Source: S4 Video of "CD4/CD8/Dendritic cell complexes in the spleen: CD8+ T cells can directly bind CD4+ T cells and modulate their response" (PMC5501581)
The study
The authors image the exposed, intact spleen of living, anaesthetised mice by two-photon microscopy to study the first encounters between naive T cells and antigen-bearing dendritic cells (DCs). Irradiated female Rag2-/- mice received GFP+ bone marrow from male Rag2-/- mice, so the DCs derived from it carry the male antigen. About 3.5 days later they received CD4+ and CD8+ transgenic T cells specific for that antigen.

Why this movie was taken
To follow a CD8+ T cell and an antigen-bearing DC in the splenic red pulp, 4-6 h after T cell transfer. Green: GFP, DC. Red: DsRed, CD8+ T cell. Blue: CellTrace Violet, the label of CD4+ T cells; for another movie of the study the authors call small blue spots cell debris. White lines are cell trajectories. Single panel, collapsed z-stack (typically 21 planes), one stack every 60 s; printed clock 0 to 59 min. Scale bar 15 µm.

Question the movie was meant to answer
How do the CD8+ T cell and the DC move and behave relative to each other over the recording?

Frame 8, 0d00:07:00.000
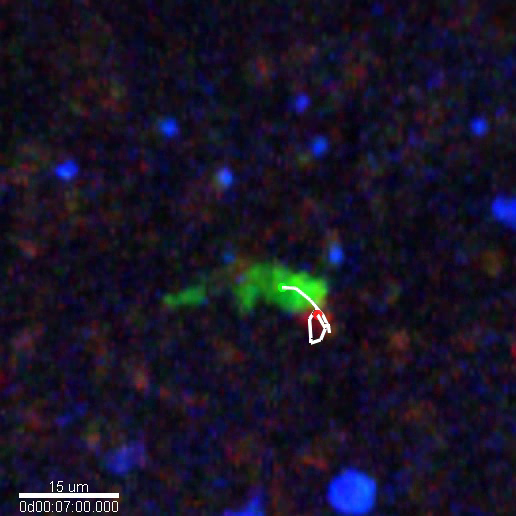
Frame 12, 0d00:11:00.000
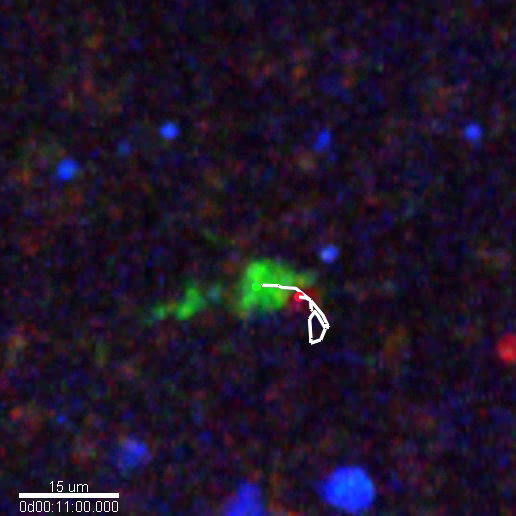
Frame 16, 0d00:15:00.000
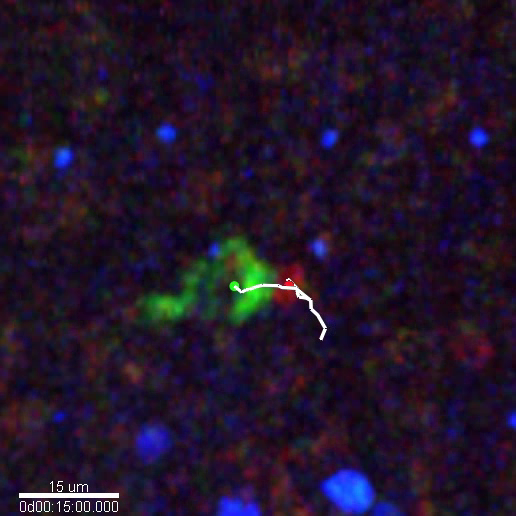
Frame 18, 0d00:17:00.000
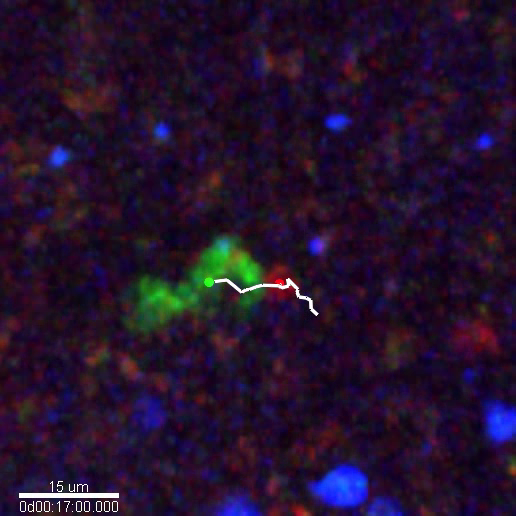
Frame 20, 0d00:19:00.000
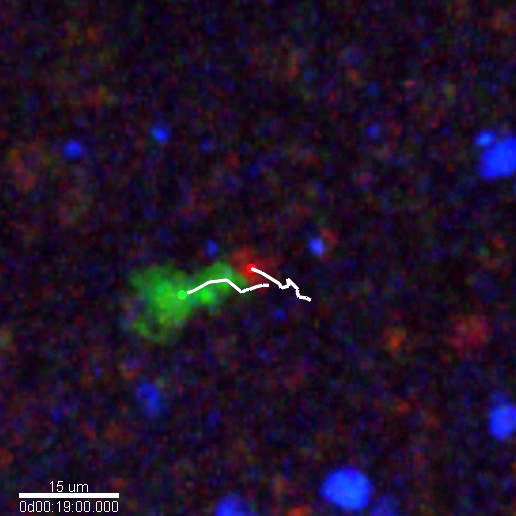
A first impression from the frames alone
The DC leads and its CD8+ T cell rides at the trailing end, moving and pausing with the retracting tail. Frames: after the forked process becomes the leading dendrite, the T cell stays at the DC's rear for about 15 min. It elongates along the tail when the tail pulls in (17-19 min) and stalls when the tail stalls (19-21 min). Established knowledge: naive T cells usually crawl on their own, and antigen recognition tends to arrest them on a DC. Inference: a motile DC may carry an adherent T cell through red pulp, so a stable conjugate need not be a static one. Towing and active following look the same here.

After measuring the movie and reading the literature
T cell trails behind a moving dendritic cell
In one pair of cells in a living mouse spleen, a CD8+ T cell stayed at the back of a moving dendritic cell for about a quarter of an hour, but the movie cannot show whether it was pulled, crawled or was carried.

What could not be tested comes first. The movie is a projection at one-minute intervals, so contact in depth, force, antigen dependence and LFA-1 dependence are untested. It shows one pair, and no other movie viewed shows a CD8/DC conjugate that travels.

The first reader said that a CD8+ T cell rides at the trailing end of a dendritic cell (DC) and moves and pauses with its retracting tail.

The position is right for this episode. In 17 of 17 consecutive frames (6-22) the T cell lies 152-179 degrees from the direction of DC movement. The DC moves about 16 um after correction for about 3 um of drift, and the red body is clear. It is one episode. When the DC is nearly still (frames 30-36) the T cell has no rear position, and at frames 44-51 it is mostly on the leading side.

The coupling is not established. One-minute correlations are near zero, but simulated rigid towing would also be hard to detect. Over three minutes the correlation with the tail edge is 0.22, lower than simulated rigid towing. Correlation with the DC body, 0.42 over three and 0.51 over four minutes, fits partial coupling. The burst at 17-19 min is real and shared. At 19-21 min the T cell and DC body both slow, while the edge seems to go on, within noise. A gap then opens to 4.4 um at frame 23, partly because a thin tail leaves the mask, and the T cell moves on -2.8 um while the body moves -0.9 um.

In frames 1-5 the T cell had shifted about 5.8 um along the DC, away from the future front, before the body left. After the DC reverses at frames 52-56 it is again behind, but there the red is faint and the authors' marker carries the evidence.

My reading, about 55%, is loose attachment with lag. Elastic towing is the strongest rival.

The paper already says of this movie that CD8/DC contacts do not arrest either cell and that T cells roll on the DC surface while both migrate as a complex. Figures 3 and 4 and both notes do not show this pair. Only the rear position and lag are left as new, in one pair, and any slower attached cell could show them. I score it low.

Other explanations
1. Towing by the retracting tail. For: rear position, burst together at frames 18-20, slowing of T cell and body together at frames 20-22, T-body r 0.42-0.51 over 3-4 min, visible strands. Against: T-edge r 0.22 over 3 min is below simulated rigid tow. The simulation tests only a rigid link along x; an elastic tether is not excluded. About 25%, mostly elastic.
2. Active following or a shared stromal path without steady adhesion. For: movement in frames 23-29 with the DC body nearly still; gap at frame 23. Against: the gap closes within two minutes. About 15%.
3. Passive geometry: any slower attached cell ends up behind a moving one. This is compatible with all of the above, and it means that the rear position by itself says little.
4. Drift carrying both: debris moves about 3 um against about 16 um of DC movement after correction. Under 3%.
5. Painted markers misleading the tracking: masked, and the red body is visible in frames 5-20; a real problem at frames 54-60 (red z 3.0-5.6). Under 3% for frames 6-22.

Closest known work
PMC5501581 (source, text opened; nearest): same pair; reports the T cell rolling on the DC and both migrating as a complex. Left as new: only that this one T cell sits at the rear and lags.
PMC6682365 (opened): stable (>=20 min) conjugates of naive CD4 T cells with migratory DCs in lymph node, ICAM-1 dependent. Same: long antigen-specific conjugates. Differs: CD4, lymph node, T cell arrest; no trailing position in the passages found.
PMC3063765 (abstract only): red-pulp DCs and effector CD8+ T cells in Listeria infection; DCs non-motile.
PMC12456409 (abstract only): uropod contraction in DCs; no T cell.
Lead from memory only: motile T-B conjugates with the B cell leading (Okada 2005); not found or opened.

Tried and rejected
First T cell tracker locked on the painted marker; replaced by a masked centroid. Debris tracker restarted with correct positions; only spot A used. First tow simulation reused edge noise and was too optimistic; replaced. My first draft called the gap variation three times the expected value and the joint stall false: both too strong, and withdrawn here. Edge measure fails after frame 45. Elongation as a sign of traction: within scatter. Position behind the DC is not general: in frames 30-36 angles are 24-116 degrees while the DC is nearly still. S5: a CD8+ cell leaves its DC at about 49-54 min, no test of trailing.

